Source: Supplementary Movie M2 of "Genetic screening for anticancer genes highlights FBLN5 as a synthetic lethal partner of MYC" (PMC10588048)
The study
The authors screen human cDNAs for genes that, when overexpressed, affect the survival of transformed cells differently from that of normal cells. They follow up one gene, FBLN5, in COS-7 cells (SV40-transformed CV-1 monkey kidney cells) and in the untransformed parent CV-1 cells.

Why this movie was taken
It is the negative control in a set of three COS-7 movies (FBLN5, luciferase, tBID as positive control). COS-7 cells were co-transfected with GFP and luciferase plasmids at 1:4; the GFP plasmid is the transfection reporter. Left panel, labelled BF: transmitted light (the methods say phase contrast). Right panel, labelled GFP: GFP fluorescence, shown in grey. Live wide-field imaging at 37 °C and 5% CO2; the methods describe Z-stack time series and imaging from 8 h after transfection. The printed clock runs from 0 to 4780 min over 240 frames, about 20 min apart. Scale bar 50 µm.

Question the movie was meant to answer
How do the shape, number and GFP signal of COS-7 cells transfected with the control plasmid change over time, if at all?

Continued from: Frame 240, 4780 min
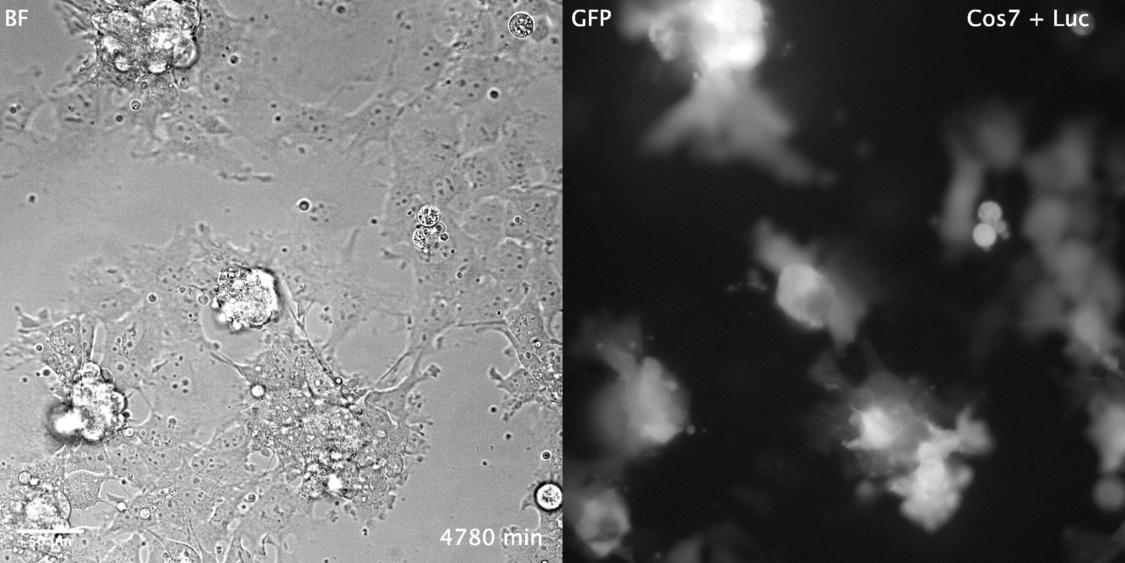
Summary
COS-7 cells turn introduced plasmid into soluble GFP, which fills cell bodies and processes, while SV40 large T antigen is known to keep them cycling. At 0 min the cells are sparse, ragged and without detectable GFP. The first expressers appear by about 60-200 min, then brighten and are joined by others over the following days. Division is under way by 480-560 min and continues to 4680 min: more than 20 cells round up and become pairs, at least eight of them GFP-positive, with both daughters keeping GFP (for example 1400, 2100, 2880, 3060, 3340, 3520 and 3860 min). One oversized cell cleaves into about six at 840 min. Early contraction in some cells reverses by about 1200 min. Contacts stretch into GFP-filled tethers by 1800 min and later retract. By 4120-4780 min thin, spread cells occupy much of the former gaps, while bright expressers sit in or under thick, refractile clumps. A few cells probably die. Two expressers bleb abruptly, one at 4180-4200 min that breaks into sealed, fluorescent spheres and one at 4560-4580 min that ends as a granular sphere.

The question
The movie answers partly. Shape: cells go from ragged and sparse (0 min) to broad, spread sheets alongside refractile clumps (4120, 4780 min), with repeated reversible rounding, much of it mitotic. Number: occupied area increases and divisions far outnumber visible deaths, so the population probably grows, but overlap and traffic across the field prevent a reliable count. GFP: undetectable at 0 min; signal above a fixed threshold covers about 15% of the field at 1800 min, 26% at 2800 min and half at 4600 min, an upper limit because out-of-focus glow widens it. Background stays nearly level and saturation is negligible until late, so the rise is real, although thickness and defocus prevent per-cell quantification. Most GFP-positive regions persist and death looks local, so wholesale killing is absent. Luciferase itself is not seen. In the companion FBLN5 movie, expressers end in a few refractile clumps and loose spheres on mostly bare substrate, unlike here, though that field starts sparser and one field each cannot settle the comparison.

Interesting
Bright GFP increasingly coincides with refractile clumps (2720, 4120, 4780 min), while the expressers clearly seen to divide are mostly the dimmer ones. High expression may stress cells or weaken adhesion, or piled cells may simply look brighter because they are thicker. The association is fairly clear, its cause uncertain. Confocal volume measurements, a constitutive second fluorophore, viability dyes and a plasmid-dose series would separate these.

Weak GFP appears late in many right-hand cells (4120 min). Inheritance contributes, since dividing expressers pass GFP to both daughters, and one apparent daughter of the 2100 min division divides again at 2880 min, about 13 h later. In HeLa and U2OS cells, plasmid expression began only after mitosis (PMC8776997), so new expressers may also be created at division; slow accumulation or migration into view remain possible. Lineage tracking with a nuclear marker, cell-cycle arrest, and plasmids with or without an SV40 origin would help.

The fluorescent spheres persist from 4200 to 4780 min without visible uptake by neighbours. This could mean sealed apoptotic bodies and slow clearance by these fibroblast-like cells. Persistence is clear, apoptosis likely, poor clearance tentative from one event. Annexin V with a membrane-impermeant dye, a caspase reporter and labelled neighbours would test it.

